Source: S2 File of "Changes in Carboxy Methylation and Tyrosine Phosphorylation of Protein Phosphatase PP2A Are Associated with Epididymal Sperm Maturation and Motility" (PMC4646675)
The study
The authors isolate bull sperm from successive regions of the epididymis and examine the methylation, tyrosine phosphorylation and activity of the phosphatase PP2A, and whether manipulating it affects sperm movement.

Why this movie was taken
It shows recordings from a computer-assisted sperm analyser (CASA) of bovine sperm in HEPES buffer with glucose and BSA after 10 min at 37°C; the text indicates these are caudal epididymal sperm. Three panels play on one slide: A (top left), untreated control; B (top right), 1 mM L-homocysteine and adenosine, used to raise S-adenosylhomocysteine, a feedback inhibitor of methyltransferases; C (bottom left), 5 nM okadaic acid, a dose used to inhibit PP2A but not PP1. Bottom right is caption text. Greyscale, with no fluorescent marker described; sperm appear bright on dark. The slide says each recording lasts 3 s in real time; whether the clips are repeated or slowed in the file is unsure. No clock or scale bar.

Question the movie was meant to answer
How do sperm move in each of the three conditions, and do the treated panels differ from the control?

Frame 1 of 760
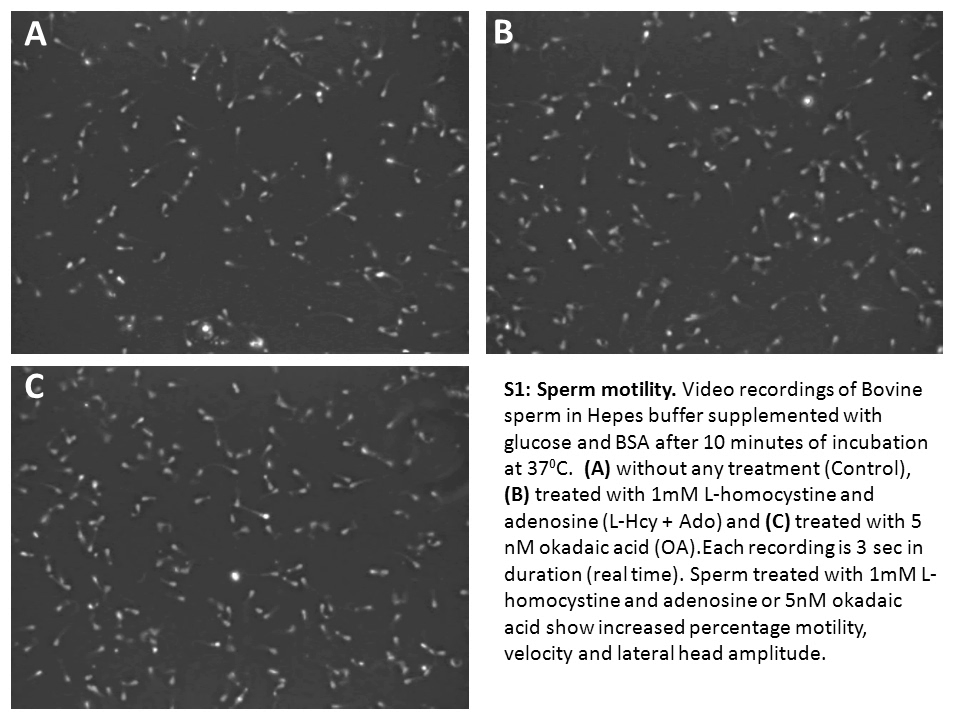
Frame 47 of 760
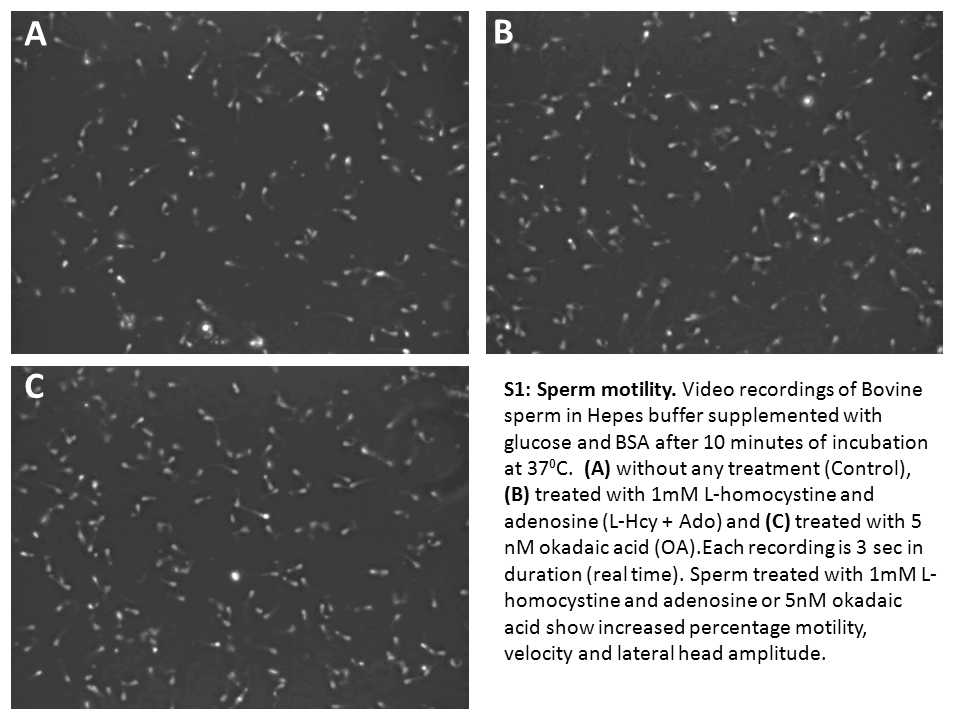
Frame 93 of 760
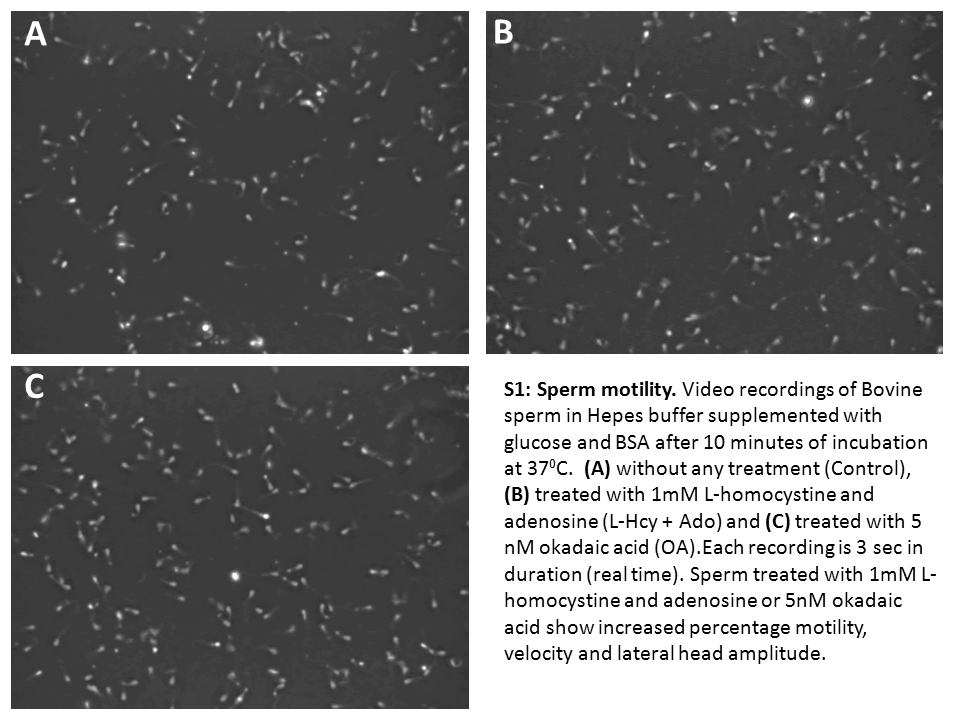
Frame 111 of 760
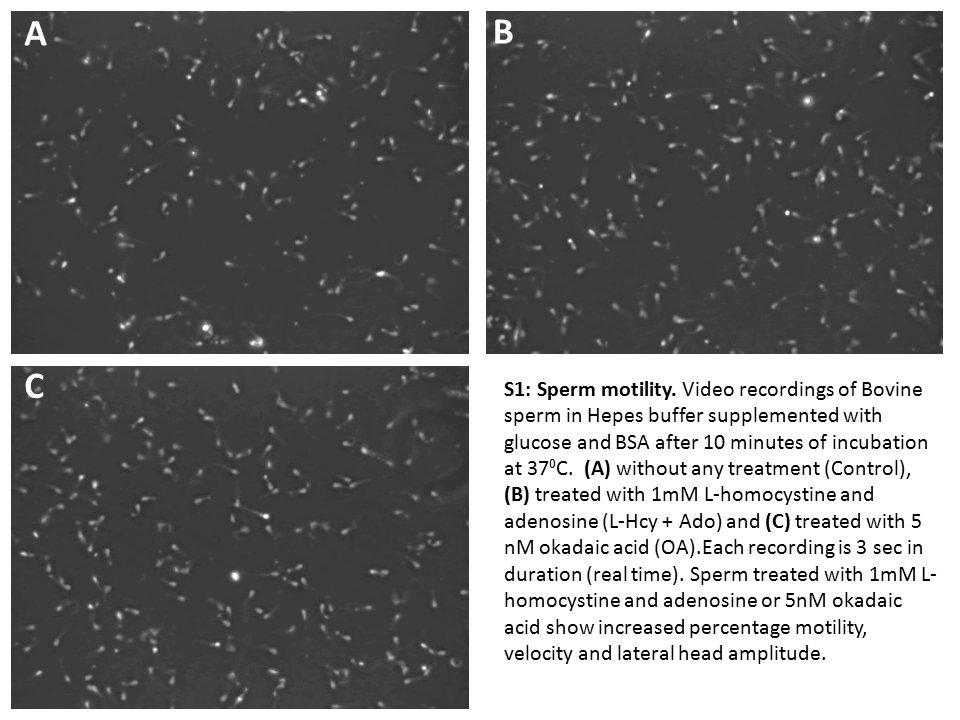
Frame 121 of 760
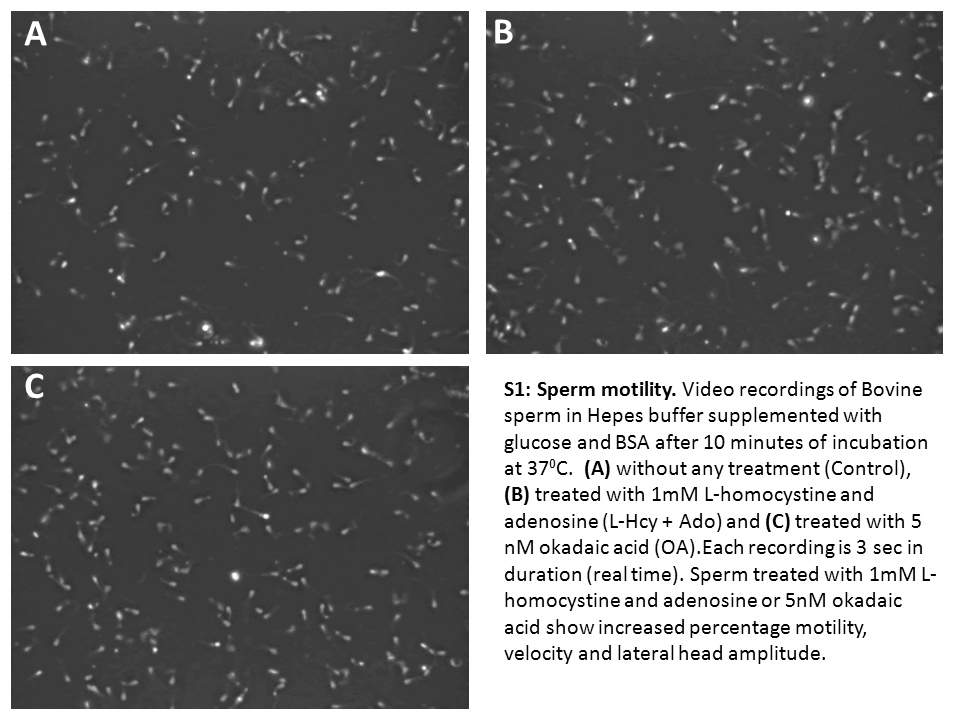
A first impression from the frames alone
Treated sperm complete circles sooner than control, but the circles are not clearly tighter. Seen: most movers in each panel follow arcs of roughly two to three head lengths radius, and treated cells, especially in C, close more of the loop in the same number of frames, with wider head swings. Known: hyperactivated mammalian sperm usually beat more asymmetrically and turn more tightly. Inference: lowering the phosphatase brake may raise beat frequency or power while leaving beat asymmetry nearly unchanged, so this would be stronger activated motility and not hyperactivation. The caption's percentage, velocity and head amplitude do not separate these. The comparison assumes that all clips cover 3 s at equal magnification.

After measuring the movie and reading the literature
Two "equivalent" drugs may steer sperm differently
In one short clip per condition, bull sperm given either drug swam faster than untreated sperm, but only the okadaic-acid clip held more tight circlers, while the homocysteine-adenosine clip kept the control's curvature; one clip each cannot show that the drugs caused the difference.

The tests that would settle this cannot be run on this file: it has one field per condition, no replicate bulls, unresolved tails and no hyperactivated control. What follows describes three clips, not two drugs.

Bull sperm that do not roll swim in circles, tighter when the tail beat is more lopsided (PMC8387022). Circle size is therefore an indirect guide to steering. The first reader judged that treated cells loop sooner but not tighter, and inferred stronger activation rather than hyperactivation.

The clips play in turn. Tracking gave 46 control, 138 L-Hcy+Ado and 132 OA mover tracks. Treated cells are about twice as fast, and turning rises from 2.8 to 4.9 and 7.5 degrees per sample. "Sooner" is firm for OA; for L-Hcy+Ado it weakens when each cell is counted once (p=0.03-0.16).

"Not tighter" holds for L-Hcy+Ado overall (curvature 0.030 vs 0.038, p=0.52), although its slow cells lean the other way (p=0.08). For OA it mostly fails: 47/132 tracks have radius below 15 px, against 28/138 and 6/46, and median curvature is 0.053 (p=0.028 against control). But the all-mover OA-control difference is not significant in long tracks (p=0.09), fast cells (p=0.23), fitted circles (p=0.17), isolated tracks (p=0.09) or three of five single-frame counts.

The reason may be two mixed swimming modes. Steady-headed cells arc; strongly flickering cells go nearly straight. Among steady heads OA is consistently tighter than control (0.069 vs 0.041, p=0.0005; one cell once p=0.0008-0.005, isolated p=0.008), and L-Hcy+Ado is not. This split was chosen after seeing the data. Strong flicker occurs in 0/45, 30/127 and 11/118 tracks, or 1/32, 21/94 and 7/86 when isolated.

Seen: these counts. Untested: that flicker is rolling, that OA raises beat asymmetry, and that the drug rather than the field is responsible. OA also has more clockwise turners, which fits a wall or focus difference.

The authors group both drugs and say the patterns resemble hyperactivation. Their Fig 7 bars give VSL/VAP near 0.60, 0.71 and 0.57, the same direction, unremarked and perhaps not independent. Fig 8 shows only partial PP2A loss with L-Hcy+Ado, so dose alone might separate the drugs.

PP2A inhibition promoting hyperactivation is already known (PMC9737803). What is left as new is the contrast between these two treatments, a lead for retracking the nine experiments, with adenosine and homocysteine given separately.

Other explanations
1. Field, capillary-wall or sample variation. For: n=1 field each; strong turners clockwise 44/77 C, 6/22 A (p=0.016), 24/59 B (p=0.083). Against: clockwise and anticlockwise C cells have similar radii (13.6, 12.8 px), and Fig 7 splits the same way, but perhaps from the same recordings. About 0.45; untestable here.
2. Activation with unchanged asymmetry in both treatments (the reader). For: B (A-B curvature p=0.52; low-flicker p=0.24); all-mover A-C not significant in several subsets. Against: C low-flicker tracks and tight-circle counts. About 0.25 for C, 0.6 for B.
3. Newly recruited cells circle tightly, rather than the same cells changing. For: moving share rises. Against: B recruits equally, yet 28/138 vs 47/132 tight. About 0.3 as a contributor; individual cells were not followed before and after.
4. Different capture or playback rate. Cannot change curvature; Fig 7 VAP over tracked speed gives 39, 35, 40 (assumes the data are comparable). Could alter loop time. About 0.05.
5. Tracking error or crowding. Simulations and 12 settings show no false tightening; excluding crowded tracks weakens all-mover A-C (p=0.09) but keeps low-flicker A-C (p=0.008) and B-C. About 0.1.
6. Full hyperactivation in both (authors' wording). For C partly compatible; B fast tracks are straighter (linearity 0.68 vs 0.48). About 0.1 for B.

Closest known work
Nearest opened: PMC4646675 (source). Same cells and drugs; speed, ALH, percent motility and a hyperactivation remark. Left as new: path curvature and flicker measured, and the contrast between the two drugs.
PMC9737803 (opened passages): phosphatase-inhibitor review. Lists bovine 5 nM OA only from the source paper, a hyperactivation-like pattern in mouse with another inhibitor, and cites Suzuki 2010 on PPP2 and hamster hyperactivation (not opened). So PP2A inhibition promoting hyperactivation is known; no curvature in passages read.
PMC8387022 (opened passages): bovine circles tighten with flagellar asymmetry, rolling straightens paths; driven by viscosity, not phosphatase.
PMC4354980 (opened passages): mouse non-rolling cells circle, rolling cells go straight; no phosphatase inhibitor in passages read.
PMC6930163 (opened passages): cites the source for GSK3; nothing on curvature seen.
Not opened: PMC4448887, PMC9502204, PMC11169588.

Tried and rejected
Loops or splices inside a clip: none. Magnification difference: none. Tracking bias from crowding: none at control curvature. Head overlap as the source of flicker: the B-C difference survives isolation, 21/94 vs 7/86, although one isolated control track then flickers. Fragment double counting: the all-mover A-C contrast becomes unstable, the low-flicker contrast stays. Beat frequency: spectra similar but aliasing and filtering make them unusable. Handedness: kept as a warning of a field effect. Searches found no phosphatase-inhibitor study of sperm path curvature.

